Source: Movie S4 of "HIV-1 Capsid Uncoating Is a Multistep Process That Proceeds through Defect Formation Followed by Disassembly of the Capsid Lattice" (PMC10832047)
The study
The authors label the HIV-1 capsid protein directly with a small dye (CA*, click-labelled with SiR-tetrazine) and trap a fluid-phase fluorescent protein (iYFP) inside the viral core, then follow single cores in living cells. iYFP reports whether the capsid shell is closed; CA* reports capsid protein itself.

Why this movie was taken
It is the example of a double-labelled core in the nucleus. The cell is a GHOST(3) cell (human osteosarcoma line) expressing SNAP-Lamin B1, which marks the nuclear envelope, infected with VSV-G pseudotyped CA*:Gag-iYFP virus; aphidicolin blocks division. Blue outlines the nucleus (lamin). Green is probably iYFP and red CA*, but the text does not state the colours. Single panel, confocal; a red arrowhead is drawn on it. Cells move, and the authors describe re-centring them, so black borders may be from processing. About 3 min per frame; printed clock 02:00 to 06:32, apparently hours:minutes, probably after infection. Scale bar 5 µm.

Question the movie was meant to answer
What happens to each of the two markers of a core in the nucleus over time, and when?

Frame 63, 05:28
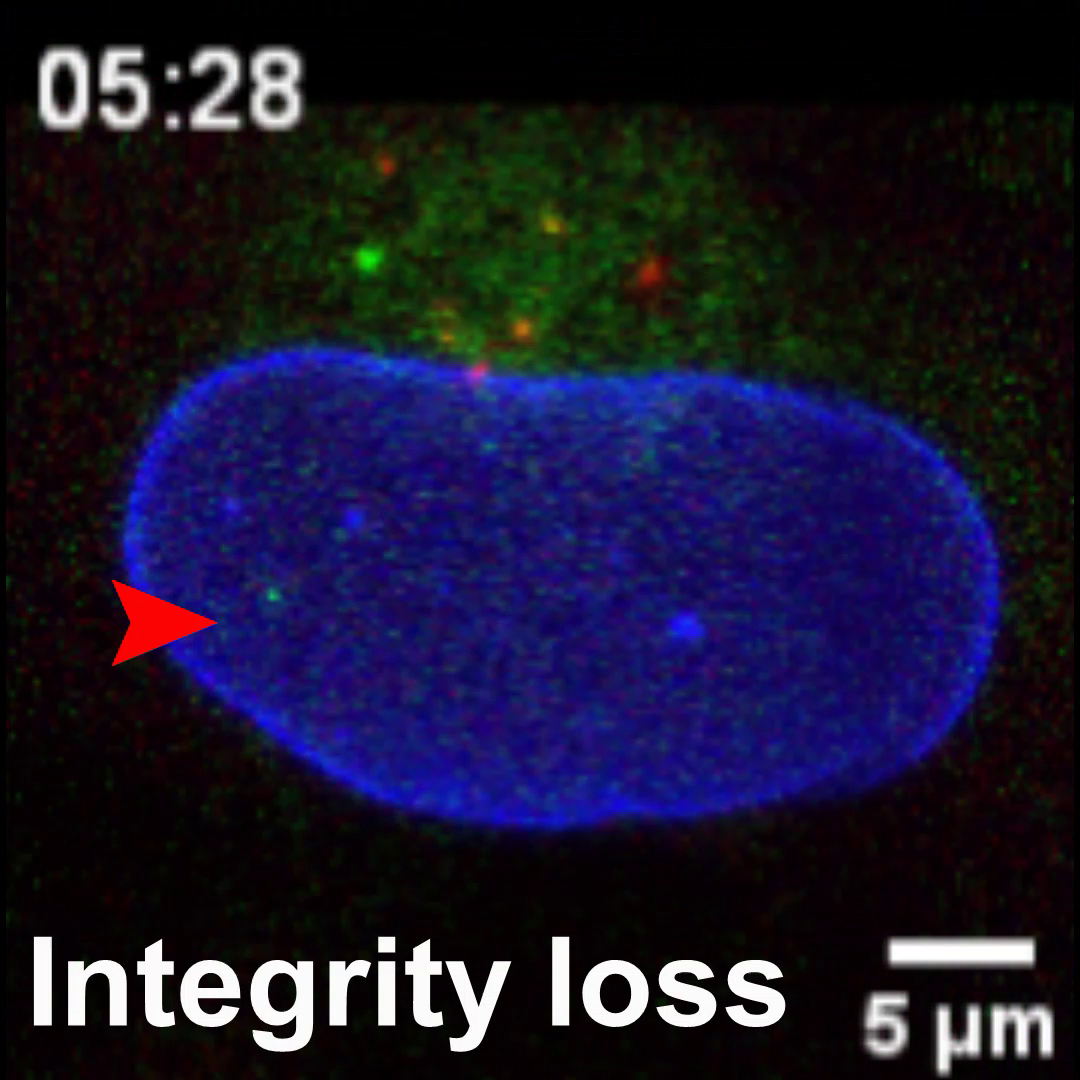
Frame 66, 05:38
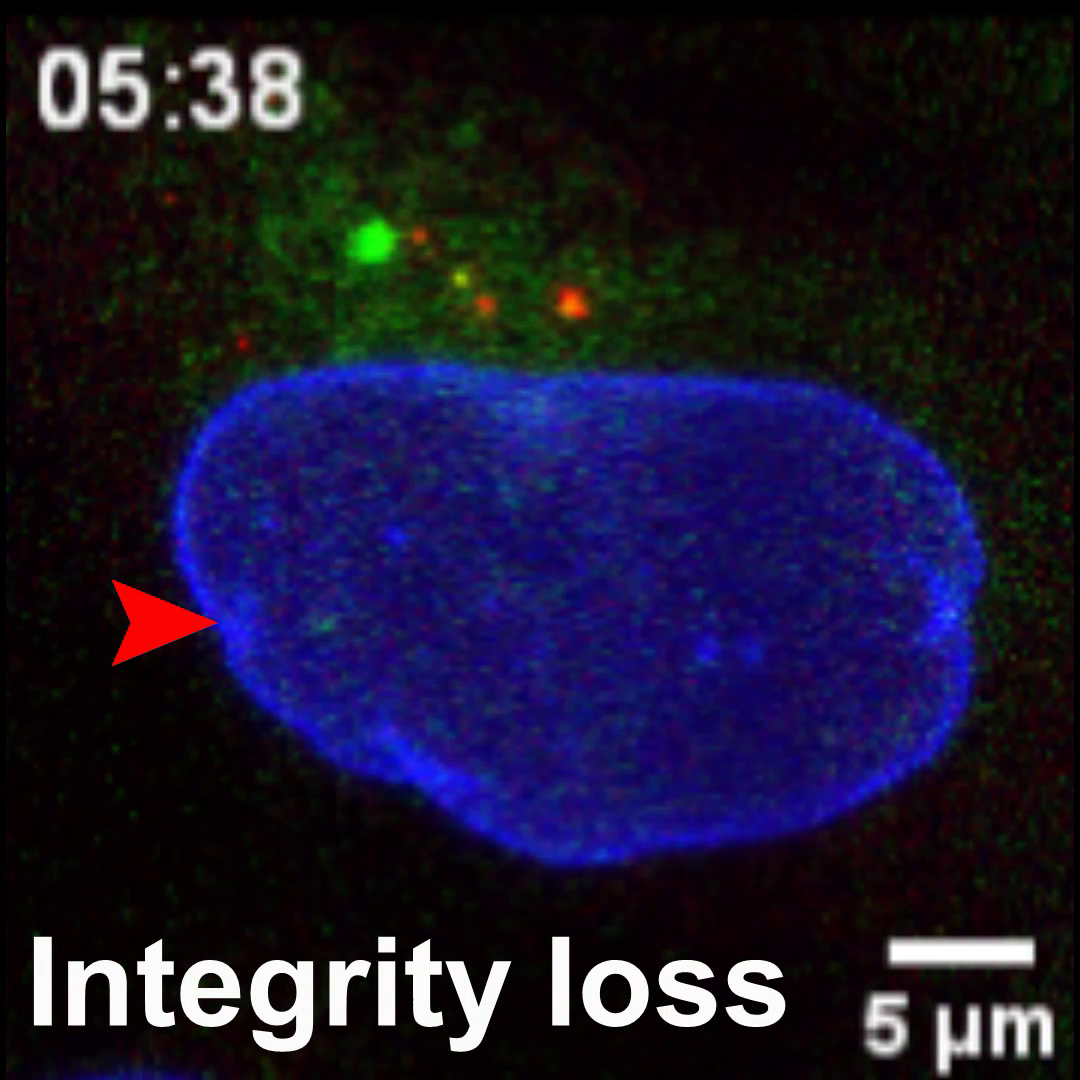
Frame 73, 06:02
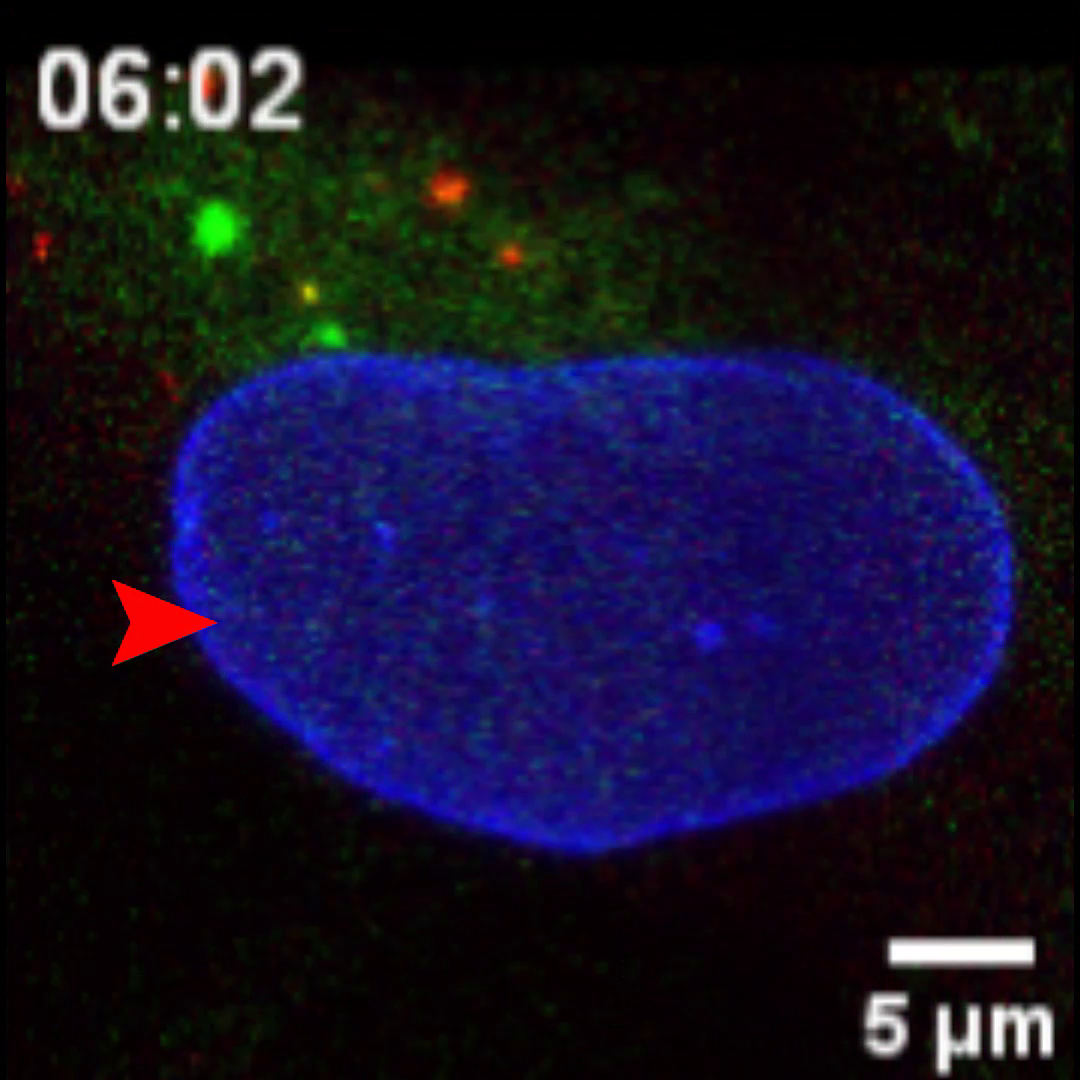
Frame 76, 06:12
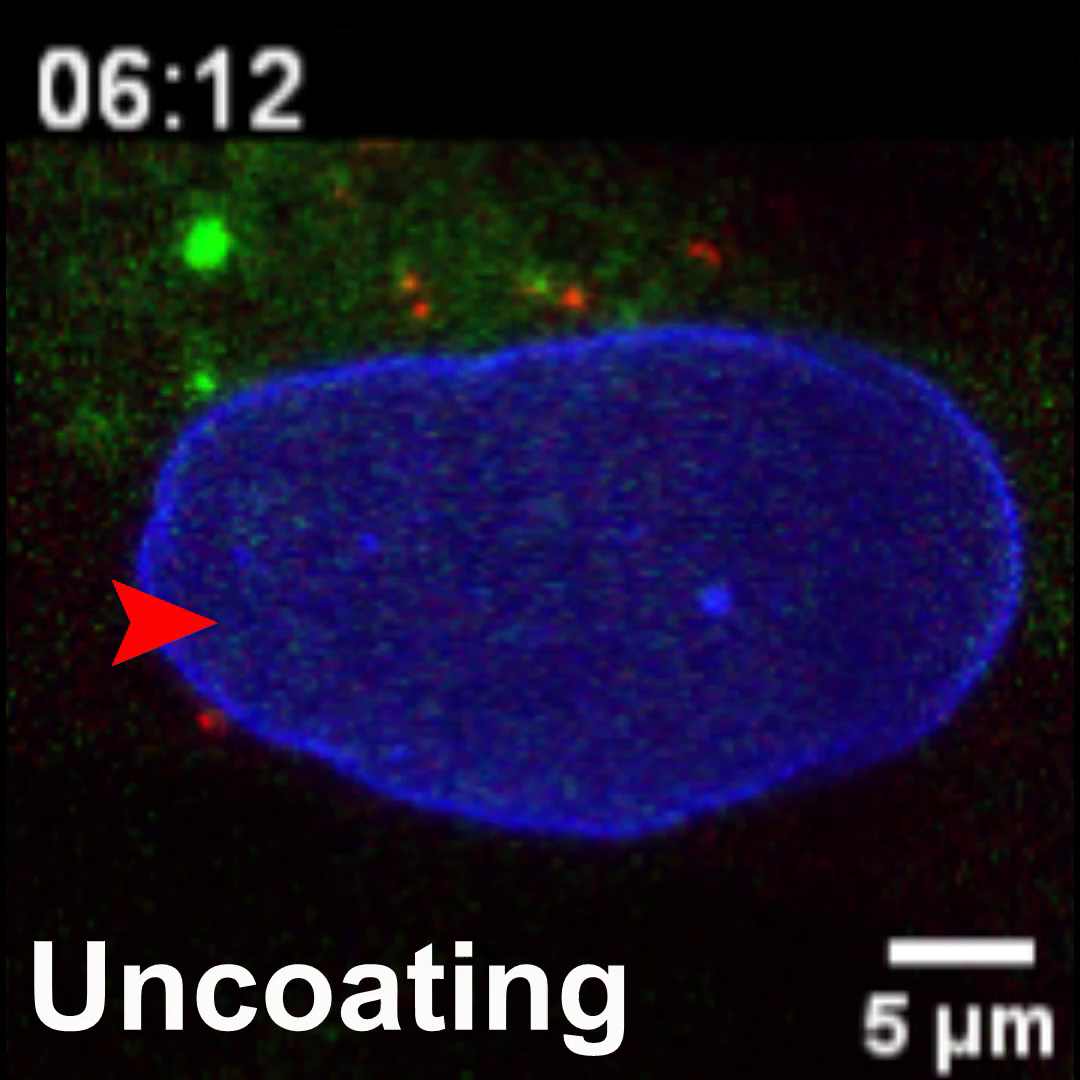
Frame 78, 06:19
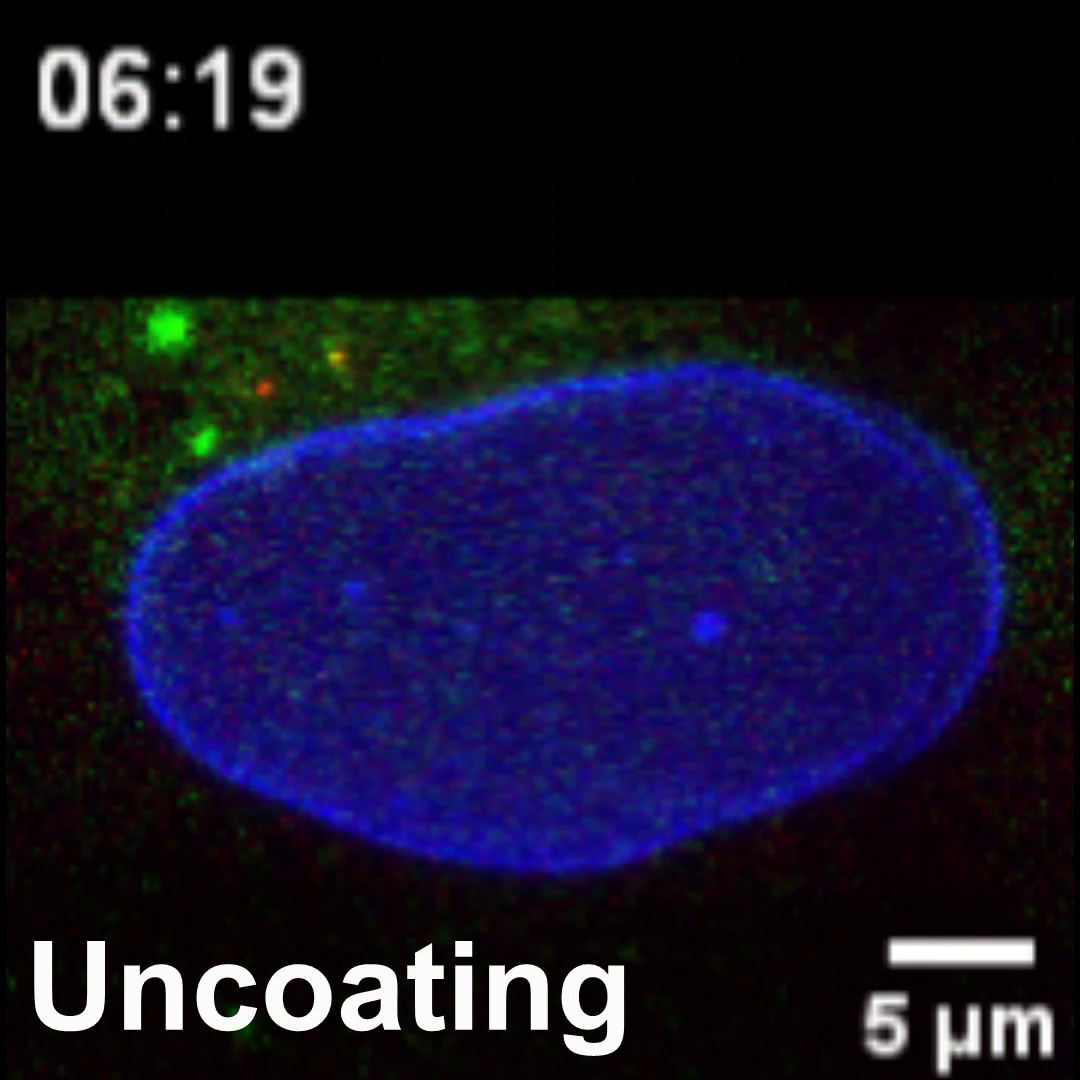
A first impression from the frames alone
The opened capsid keeps its CA* for about 40 minutes, then loses it within one or two time points. Seen: iYFP is present at 05:24, gone at 05:28 and does not return. CA* stays in the same place, flickering without clear decline, until 06:05, and no spot returns from 06:08 to the end. Inference: breach and disassembly are separate steps. A plateau followed by collapse suggests the open lattice is metastable and needs a second trigger, such as genome release, loss of a stabilising factor or deformation, rather than shedding subunits steadily from the crack. Caveats: CA* was nearly absent at 06:02 and came back at 06:05, a fold crosses the site at 06:08, and this is one core.

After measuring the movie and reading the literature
HIV shell opens, then disappears 40 minutes later
In one cell nucleus, one HIV core sprang a leak, losing its trapped marker within one frame, yet kept its shell protein for about 40 more minutes before dimming sharply, which is what the authors made the movie to show.

The test that would settle the main doubt, raw z-stacks after 06:05, cannot be run on this file. What follows is one core in one cell.

The core loses two markers in turn. The brief guessed the colours the wrong way round: iYFP is red and CA* is green. The first reader still had the order right. iYFP vanishes between frames 62 and 63 (05:24 to 05:28), from about 75 units to none, and does not return. CA* does not change across that step (71 to 67). It then stays near its earlier level for about 40 minutes. The fitted slope is -0.55 +/- 0.62 % per minute, not different from zero, but noise would hide a true 1.4 % decline about one time in four. CA* dips at 06:02, is back at 06:05, and is at background at 06:08. A step beats a straight or exponential decline by about 4 and 7 AICc units, modest support.

Whether the loss is complete is unsettled. At the lamin-predicted site, averaged green in frames 77-79 exceeds every random position, and frames 78 and 79 stand out singly. The other 6 of 8 late frames do not, and red is slightly raised there too. The nucleus also tilts as CA* is lost: a double lamin focus becomes mainly single and a fold appears. Frames are projections of chosen planes, so a focus change may exaggerate the abruptness.

The order repeats in 4 of 4 other movies opened, one core each: cytosol, nuclear rim, PF74 and THP-1. The plateau shape can be tested in none of them.

The source paper reports this result. Fig. 4C shows this cell, Fig. 4D plots a matching trace, and the text gives iYFP loss before CA* loss in all 67 nuclear cores, mean lag 29 minutes. It also limits the interpretation: averaged CA* falls by 1.4 % per minute after breach, and many traces in Fig. S11 decline. The authors propose a small defect, gradual loss, then collapse at a critical point, with factors such as CPSF6 stabilising the opened lattice. Reverse transcription inhibition did not change the lag. The metastable-lattice idea is therefore in print, and 'rather than shedding steadily' conflicts with the ensemble. Two-step opening and collapse was known in vitro; a later study finds the same order in nuclei with a lag of about 8 minutes.

The 6:02 panel called 'CA* loss' in Fig. 4C is a transient dip, a small presentational point. The order is real and published; cause and any second trigger remain untested here.

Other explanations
These concern the shape of the CA* loss in this core; likelihoods are judgements. 
1. Plateau then real collapse, about 50%: see best explanation. 
2. Steady shedding that ends below detection, about 25%. For: ensemble slope -1.4 %/min, several falling traces in Fig. S11, possible faint late signal, 23% chance of missing such a slope. Against: no slope through frame 72; step preferred by 4-7 AICc units. 
3. Focus or projection change makes the drop look abrupt, about 20%. For: frames are projections of selected planes; a lamin focus is double in frames 65-74 and mainly single from about 75, and a fold appears near the site at 75; CA* blinked at frame 73. Against: other lamin foci stay sharp and the signal stays low to frame 82. Needed test, raw z-stacks, cannot be run. 
4. Photobleaching or the core leaving the site, together about 5%. Against: CA* steady for hours before breach; no equally bright green spot found in the searched crop. The whole nucleus was not systematically searched after loss.

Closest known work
Nearest: PMC10832047 (opened, source): same core and same two-step result; differs by reporting gradual ensemble decay before terminal loss. Nothing is left as new in the main finding; only the doubtful faint late signal is unreported. 
PMC13223229 (opened in passages): dual-labelled nuclear cores, content marker lost first, 50% GFP-CA loss about 8 min later; lenacapavir preserves the lattice, PF74 shortens the second step. Same order, shorter lag, different CA label. 
PMC6039174 (opened in passages): in vitro opening then rapid lattice disassembly, with residual CA; same steps, much faster, cell-free. 
PMC10863983 (opened in passages): IP6 slows collapse, lenacapavir holds the opened lattice in vitro, CPSF6 discussed; covers the reader's proposed perturbations outside the nucleus. 
PMC8169111 (opened in passages): nuclear broken capsid remnants retain CA; supports a persistent open lattice, argues against cooperative disassembly. 
Li et al. PNAS 2021 (cited in PMC13223229): not opened.

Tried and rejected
Automatic tracking lost the spot in frames 21-29 (mostly locked on the red arrowhead) and drifted after frame 75; those values were not used, and frames 75-82 were re-measured at lamin-predicted positions. The first step-versus-decay fit used drifted late positions and was redone (a check replaced by 36). The frame 75 green maximum lies on the membrane fold and was not counted as CA*. PF74 frame 10 red (42) is probably a mislocated spot and was not used. Random windows overlap, so 0 of 2,330 is not a true p-value. An earlier report draft said red does not match the late green signal; that was too strong. Lag times in Fig. 4F were not digitised: by eye the curve is sigmoid with few short lags, but imaging intervals up to 10 min could cause that.

